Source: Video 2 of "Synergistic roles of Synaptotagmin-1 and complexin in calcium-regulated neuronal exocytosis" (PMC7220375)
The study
The authors use a cell-free, reconstituted single-vesicle assay with purified recombinant proteins to study how Synaptotagmin-1 (Syt1) and Complexin act on SNARE-driven membrane fusion, with and without calcium.

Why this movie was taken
It shows the condition with Syt1 but no Complexin and no added calcium. Small unilamellar vesicles carrying VAMP2 (v-SNARE, about 74 outward-facing copies) and wild-type Syt1 (about 25 copies) are added from above to a free-standing lipid bilayer containing pre-formed t-SNAREs (Syntaxin1 and SNAP-25), at 37 °C. Red is ATTO647N-PE, a fluorescent lipid placed in the vesicle membrane; it reports where vesicle lipid is. If vesicle and bilayer membranes merge, the dye can spread into the bilayer. Single panel, confocal; the white circle marks one hole spanned by a 5 µm suspended bilayer. Acquired at 7 frames per second (about 150 ms per frame); no clock is printed, and the file contains repeated frames, so playback time may differ from real time.

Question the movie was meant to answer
How do vesicles carrying Syt1 behave at the t-SNARE bilayer when Complexin and calcium are not added?

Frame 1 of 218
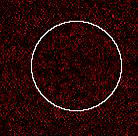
The system is a stripped-down synapse: a suspended bilayer carrying Syntaxin1 and SNAP-25 stands in for the presynaptic plasma membrane, and small vesicles carrying VAMP2 and Syt1 stand in for synaptic vesicles. From other work, VAMP2 zippers with the t-SNAREs from the membrane-distal end inward, and the force of that assembly pulls the two membranes together until they merge. Syt1 binds acidic lipids and the t-SNAREs, so it can help hold a vesicle at the bilayer, and in neurons it couples calcium entry to release. Complexin also binds the assembling SNAREs and is thought to help hold them partly zippered. With Complexin and calcium left out, the experiment asks whether vesicles that reach the bilayer stay docked or go straight on to fuse. ATTO647N-PE can tell these apart: a docked vesicle should keep its dye in a compact spot, whereas a fusing one should lose it into the bilayer as a spreading, fading cloud.

For now the bilayer appears unoccupied. Inside the circled hole there is only dim, grainy signal much like that outside it, with no spot that stands out as a vesicle and no broad glow of delivered lipid. The t-SNAREs, unlabelled here, are presumably waiting for a partner.

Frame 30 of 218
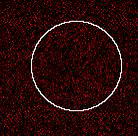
The bilayer is still waiting for its first vesicle. Across this interval no ATTO647N-PE spot holds its place inside the hole. One small speck near the rim early on rises slightly above the background flicker but lasts a single exposure, about 150 ms, so it is at most a vesicle passing through and not a docked one. The signal over the membrane has not risen either, so there is no sign that vesicle lipid has been delivered.

This quiet says little yet about Syt1 or the SNAREs. VAMP2 can engage the t-SNAREs only once diffusion brings a vesicle within a few nanometres of the membrane, and with vesicles added from above, arrival at a single 5 µm patch is probably rare and random. The empty stretch does give a useful baseline: a vesicle that docks should stand out as a compact, persistent spot against it.

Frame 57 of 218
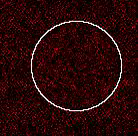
The bilayer still has no vesicle that stays. At most it may be getting its first brief visitors. The ATTO647N-PE signal gathers into a faint patch near the rim early in this interval, gone by the next sampled moment. Now a small spot, slightly above the background grain, lies inside the hole on a different part of the membrane. Either could be a vesicle, but both are close to the noise.

If they are vesicles, the early one probably drifted through the focal plane without enough SNARE or Syt1 contacts to hold it. A free vesicle of this size should diffuse through the confocal slice within about one exposure. One loosely attached vesicle wandering over the membrane is possible but less likely, because no continuous track links the sightings.

The early patch vanished without a detectable spreading glow, so fusion has no support here. Whether the current spot persists will help separate docking from a passing vesicle or noise.

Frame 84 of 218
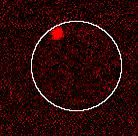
A vesicle has now reached the bilayer and appears to have docked without fusing straight away. For about 0.4 s before it is clearly seen, a faint, broad ATTO647N-PE haze, roughly 1–1.7 µm across, hangs over the same side of the hole. It is close to noise, but is what a vesicle approaching from above, still out of focus, might give. A bright, compact spot then appears close to the rim and moves less than a micrometre along it over the next two exposures. A free vesicle would probably have left the focal plane by now, so something is holding this one at the membrane. The likely tethers are partly zippered VAMP2–t-SNARE complexes, Syt1 contacts with acidic lipids or t-SNAREs, or both; the dye cannot distinguish them. Sliding fits docking, because those partners can diffuse within a fluid, suspended bilayer. In other work with this assay, some vesicles bind at the hole's edge and stay immobile (PMC6349546), so the sliding also argues against one stuck there.

The spot dims midway but then recovers, so the dip reflects focus or motion rather than lipid loss, and no glow spreads across the membrane. Replacement by a second vesicle is possible, but the short, steady path favours one. The faint spot noted earlier did not persist, so it was noise or a passing vesicle.

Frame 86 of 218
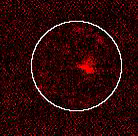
The vesicle is probably still held at the bilayer but free to roam over it. It has left the rim, and a single bright ATTO647N-PE spot now lies near the middle of the hole, roughly 2.5 µm away. If this is the same vesicle, its tethers are not anchoring it: VAMP2–t-SNARE complexes or Syt1–lipid contacts probably diffuse with it through the fluid, suspended membrane. That single step is large compared with its earlier slide, so release followed by a second vesicle landing is now a more serious alternative.

The spot has also lost its round outline, with a bright core and a weaker flare on one side. A vesicle moving while the confocal scans it line by line would look sheared like this, but dye beginning to escape through a newly opened fusion pore could also produce the flare. Bright signal remains concentrated and no clear glow fills the membrane, so fusion is possible but not shown.

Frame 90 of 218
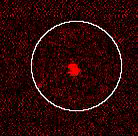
The vesicle is docked and still appears intact, with its lipid retained. ATTO647N-PE is again a bright, compact, nearly round spot, about 0.7 µm from its last position, and the flare has gone without leaving a glow over the membrane. This weakens the idea that the flare was dye escaping through a fusion pore: lipid in a fluid bilayer would probably spread over a micrometre or more within an exposure or two, draining the spot. Motion during the scan now explains the flare better. A modest lipid loss could be hidden because the spot's centre looks saturated.

The vesicle's shorter step is consistent with one vesicle wandering over the bilayer on mobile tethers, though replacement by another cannot be excluded. Syt1, perhaps with partly zippered SNAREs, may be holding it just short of fusion. That pause has been brief so far, so it does not yet show a stable clamp.

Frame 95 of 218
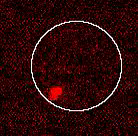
The vesicle stays docked and mobile, crossing about 1.6 µm of bilayer from near the middle of the hole to a place beside the rim. ATTO647N-PE remains concentrated in one bright, compact spot, with no glow where the vesicle was or around where it is now, so its lipid still appears to be retained and fusion has no support. The slightly angular outline again fits motion during the scan.

The vesicle's apparent standstill before this move is not a measured pause, because the file repeats one exposure until the jump. If the step took about 150 ms, it implies diffusion of a few µm² per second, roughly what membrane-anchored molecules show in fluid, free-standing bilayers. That suits a vesicle carried on a modest number of freely diffusing tethers, Syt1–lipid contacts or partly zippered SNAREs. A free vesicle could move this fast too, but its repeated return in focus favours attachment. Replacement by another vesicle remains possible.

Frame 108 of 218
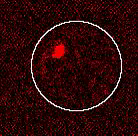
The vesicle is still docked, unfused and wandering over the bilayer, so its hold remains loose sideways. ATTO647N-PE stays in one main spot that leaves the rim and crosses the hole in steps of about 1.0, 1.0 and 0.7 µm. This chain of short, in-focus steps makes replacement by successive vesicles less likely than it seemed after the earlier 2.5 µm jump.

The spot flattens and dims beside the rim, then becomes bright and compact again. The recovery points to scan motion or a slight focus change, since lost lipid would not return. A faint patch left near the rim is too close to background to count as lipid delivery.

Syt1 on acidic lipid, with or without partly zippered SNAREs, probably keeps the membranes close while the tethers diffuse. If Syt1 were engaged in a large assembly at the contact, I would expect slower movement. Docking has outlasted several exposures, roughly a second, so fusion is at least not immediate on arrival; whether Syt1 causes the delay needs comparison with Syt1-free vesicles.

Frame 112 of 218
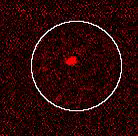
The vesicle is still docked, unfused and mobile, moving about 0.9 µm from roughly midway between the centre and the rim to just off the middle of the hole. The step matches its recent ones, so the hold has neither tightened nor let go. Tethers made of Syt1–lipid contacts or partly zippered SNAREs are probably still drifting with the vesicle through the fluid bilayer.

The ATTO647N-PE spot is somewhat smaller than before but still bright and compact, with no glow around it or where it had been. Less motion blur or a slight focus change is the simplest explanation. A small lipid loss, for instance through a pore that opened briefly and resealed, cannot be excluded, but nothing here supports it; recovery of the spot's size would argue against it.

The faint patch near the rim shows up again in about the same place. If real, it is more likely a dim, stationary particle than delivered lipid, which should have spread out, but it remains close to noise.

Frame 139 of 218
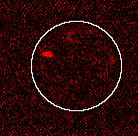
The vesicle remains docked and unfused, still roaming the bilayer on a hold that keeps it at the membrane without fixing it in place. It goes to the rim, returns toward the middle and comes back near the rim in steps of about 0.6 to 1.3 µm, so its mobility has not clearly slowed. The SNARE or Syt1 tethers have therefore probably not grown into a large, immobilising assembly.

The ATTO647N-PE spot dims at the rim but regains its size and brightness further in. That recovery weakens the earlier possibility of partial lipid loss through a transient pore and favours changes in focus or scan motion. The spot is now thin and flattened beside the rim, as once before, while faint patches elsewhere barely exceed background; neither shows lipid spreading. If each new position is one exposure, docking has lasted roughly two seconds, so Syt1-bearing vesicles can pause before fusion without Complexin, though how stable that pause is remains open.

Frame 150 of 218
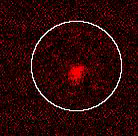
The vesicle most likely remains docked, but its ATTO647N-PE signal has broadened, so an opening fusion pore has to be considered. Just before this, it was sliding along the rim in two steps of about 0.6 µm and regaining a bright, compact spot. That recovery again suggests that its flattened look beside the rim was scan motion or focus rather than lipid loss. It then moved about 1.8 µm inward, its longest step since the early jump.

The spot is now about 0.7 µm wide at half height, up from about 0.6 µm, with a soft, grainy fringe reaching about 1 µm. Its core has hardly dimmed and its total light has risen. Simple defocus would be expected to cost light, so a fast-moving vesicle crossed by several scan lines, or one sitting better in focus, fits more easily. If a fusion pore has opened, VAMP2–t-SNARE zippering has probably overcome whatever was delaying it. The confocal line scan could then catch dye just beginning to spread, and fusion in this kind of assay is known to start with a brief burst of fluorescence (PMC6349546). No glow yet fills the membrane. A fading cloud next would support fusion; a restored compact spot would not.

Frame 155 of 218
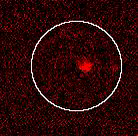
The vesicle most likely has not fused: it is still docked and mobile, about 0.7 µm further across the bilayer. The broad ATTO647N-PE signal has drawn back into a more compact bright core, with a weak flare on one side and no glow over the membrane or where the vesicle had been. Lipid released into a fluid bilayer would spread further rather than gather again, so the broadening noted last time now looks like scan motion or defocus, not the start of fusion.

The spot is smaller and slightly less intense than at its brightest. A brief pore that leaked some lipid and then closed is possible, but earlier dips of this kind recovered, so focus or motion is the simpler reading. The step is within the vesicle's usual range, so its tethers, Syt1–lipid contacts or partly zippered SNAREs, have neither tightened nor released. Whatever delays fusion is still holding, without added Complexin.

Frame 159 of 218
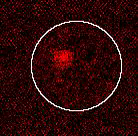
The vesicle is either still docked and moving, or just beginning to fuse; this moment alone cannot say which. It moved about 1.3 µm across the bilayer in what is probably a single exposure, since the file repeats one image until the jump. That is within its usual range, so its hold remains mobile.

ATTO647N-PE has broadened again, to nearly 0.8 µm at half height with a fringe just over 1 µm across, and its core is grainy and less intense than before. The total light has not fallen, however; it is well above the level of the last compact spot. A vesicle drifting out of focus, or lifting off as its tethers let go, should lose light, so those readings are now weaker. A fusion pore opening during the scan would let dye run into the bilayer and look like this, and fusion in this assay is known to show a burst before the dye disperses (PMC6349546). A similar broadening a few steps ago reversed, though, so fast movement during the scan remains possible. Complete fusion should next give a wider, fading cloud centred here, whereas a recovered compact spot would again mean that vesicle lipid is retained.

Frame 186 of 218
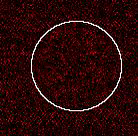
The vesicle has most likely fused, ending its docked phase without added calcium. In the next exposure its compact ATTO647N-PE spot gives way to a faint, irregular cloud about 1.2 µm wide at half height, centred nearer the middle of the hole, and the following moments return close to background. The cloud's total light is close to that of the docked vesicle, as expected if the dye spread within the membrane; a vesicle that let go and drifted out of focus should have lost light. Lipid in bilayers of this kind diffuses at about 2 µm² per second (PMC6349546), fast enough to spread this far within one exposure and then sink below the noise. A companion movie without Syt1, described as spontaneous fusion, shows the same sequence: a brief broad spot, a cloud about 1.1 µm wide, then darkness.

The cloud lies about 1 µm from the last spot, whereas dye from a pore already open there should have stayed centred. The vesicle therefore probably moved once more and fused between the two scans, which leaves the earlier broadening unexplained.

Docking lasted about three seconds, so the delay was temporary: VAMP2–t-SNARE zippering probably completed spontaneously. In this single case, Syt1 without Complexin did not hold the vesicle stably, and the bilayer is now free of any clear vesicle.

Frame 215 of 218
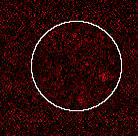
The bilayer stays without a clear docked vesicle, as expected if the earlier one merged completely and gave up its lipid. ATTO647N-PE over the membrane stays no higher than it was away from the spot while the vesicle was docked, for about a second of real time, and the bright, compact spot never recovers. Brief defocus, which explained the earlier dips, therefore no longer fits. The darkness itself cannot separate fusion from loss of a vesicle that drifted away, because dye diluted into the membrane and dye carried off both end here; the broad, dim cloud remains the main evidence for fusion.

At the end, a faint spot about 0.4 µm across appears inside the hole, about two-thirds of the way from the centre to the rim, far dimmer than the docked vesicle. It is no stronger than a patch that came and went in one exposure before the vesicle arrived, so a single weak sighting does not show docking.

A pause followed by loss fits later work with similar vesicles: without Complexin, about 80% of Syt1 vesicles stayed mobile and fused on average 5–6 s after docking, while about 20% were immobile and clamped (PMC9020821). This one belongs with the mobile majority, but one vesicle cannot establish the delay.

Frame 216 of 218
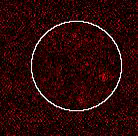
The bilayer shows no change: it still has no clearly docked vesicle, and no lipid glow has developed over it. The faint ATTO647N-PE spot about two-thirds of the way out to the rim is still there, but the background grain is identical too, so this is almost certainly the same exposure repeated in the file. Its persistence therefore says nothing about whether Syt1 or the SNAREs have caught a new vesicle, and a passing vesicle or noise remains just as possible. The reading of the earlier vesicle, a pause of roughly three seconds followed by probable spontaneous fusion, is neither strengthened nor weakened.

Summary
The suspended bilayer carries Syntaxin1 and SNAP-25, and the vesicle carries VAMP2 and Syt1. Assembly of VAMP2 with the t-SNAREs can pull the membranes together and merge them, while ATTO647N-PE reports whether vesicle lipid stays concentrated or spreads. The bilayer held no persistent vesicle through frame 57. After a faint, out-of-focus-looking haze (frames 60–72), a compact spot appeared near the rim at frame 73. Probably one vesicle then roamed the bilayer until about frame 159, a docked phase of about three seconds (21 exposures at 7 per second). Its spot broadened several times, and until frame 159 became compact again each time, so it appeared to keep its lipid. At frame 163 the spot was replaced by a faint cloud about 1.2 µm wide at half height, with total light close to the docked vesicle's; background followed from frame 168. Spontaneous fusion is the likeliest cause, presumably because SNARE zippering was completed. No clear docked vesicle followed; the faint spot in frames 215–216 is near noise.

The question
The movie answers partly. Without added Complexin or calcium, a Syt1 vesicle docked, stayed mobile and unfused for about three seconds (frames 73–159), and then probably fused spontaneously (frames 159–163). Syt1-bearing vesicles therefore need not fuse on arrival, but this one was not held stably. Fusion rests on one broad, dim cloud followed by lasting loss of the spot; the study's Syt1-free movies, described as spontaneous fusion, show the same sequence, with clouds of 1.1–1.2 µm. Those single Syt1-free vesicles waited about 2.4 s (no Complexin) and 1.9 s (with Complexin), so these movies alone cannot credit the pause to Syt1. By contrast, in the companion movie with Syt1 and Complexin a vesicle soon stopped moving and stayed in place to the end without fusing. In later work with similar vesicles, about 80% of Syt1 vesicles without Complexin were mobile and fused on average 5–6 s after docking, and about 20% were stably clamped; the same group reports that Syt1 alone delays fusion but does not stably clamp it (PMC9020821).

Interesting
1. The docked vesicle moved 0.4–2.5 µm between exposures, about 2.4 µm² per second overall (1.5–3.5), close to the 2.2 ± 0.8 µm² per second measured for lipid in bilayers of this kind (PMC6349546). It may ride on few, mobile tethers rather than a large Syt1–SNARE assembly. The mobility is fairly certain if it is one vesicle; the tether number is a guess. Fast tracking with Syt1 mutants that cannot bind lipid, t-SNAREs or each other, or with VAMP2 that cannot fully zipper, would test it.

2. The lipid spot broadened at frames 86, 150 and 159, with recovery after the first two. The last two also gained total light, so plain defocus fits poorly. Movement during the scan is likeliest; a pore that opened briefly and closed is a low-confidence alternative. The final cloud formed about 1 µm from the frame 159 spot, whereas in the Syt1-free fusions the cloud stayed within about 0.1 µm of the preceding broad spot. The vesicle therefore probably fused after frame 159 was scanned. Faster imaging with a contents dye alongside the lipid dye would settle this.

3. With about 13 VAMP2 and 28 Syt1 copies, vesicles docked immobile and rarely fused until calcium was added (PMC6349546), unlike this vesicle with about 74 VAMP2 and 25 Syt1. SNARE complexes in excess of those Syt1 can restrain may drive fusion unless Complexin holds them; this movie is only consistent with that. Delay distributions from many vesicles, with VAMP2 and Syt1 copy numbers varied separately, would test it.

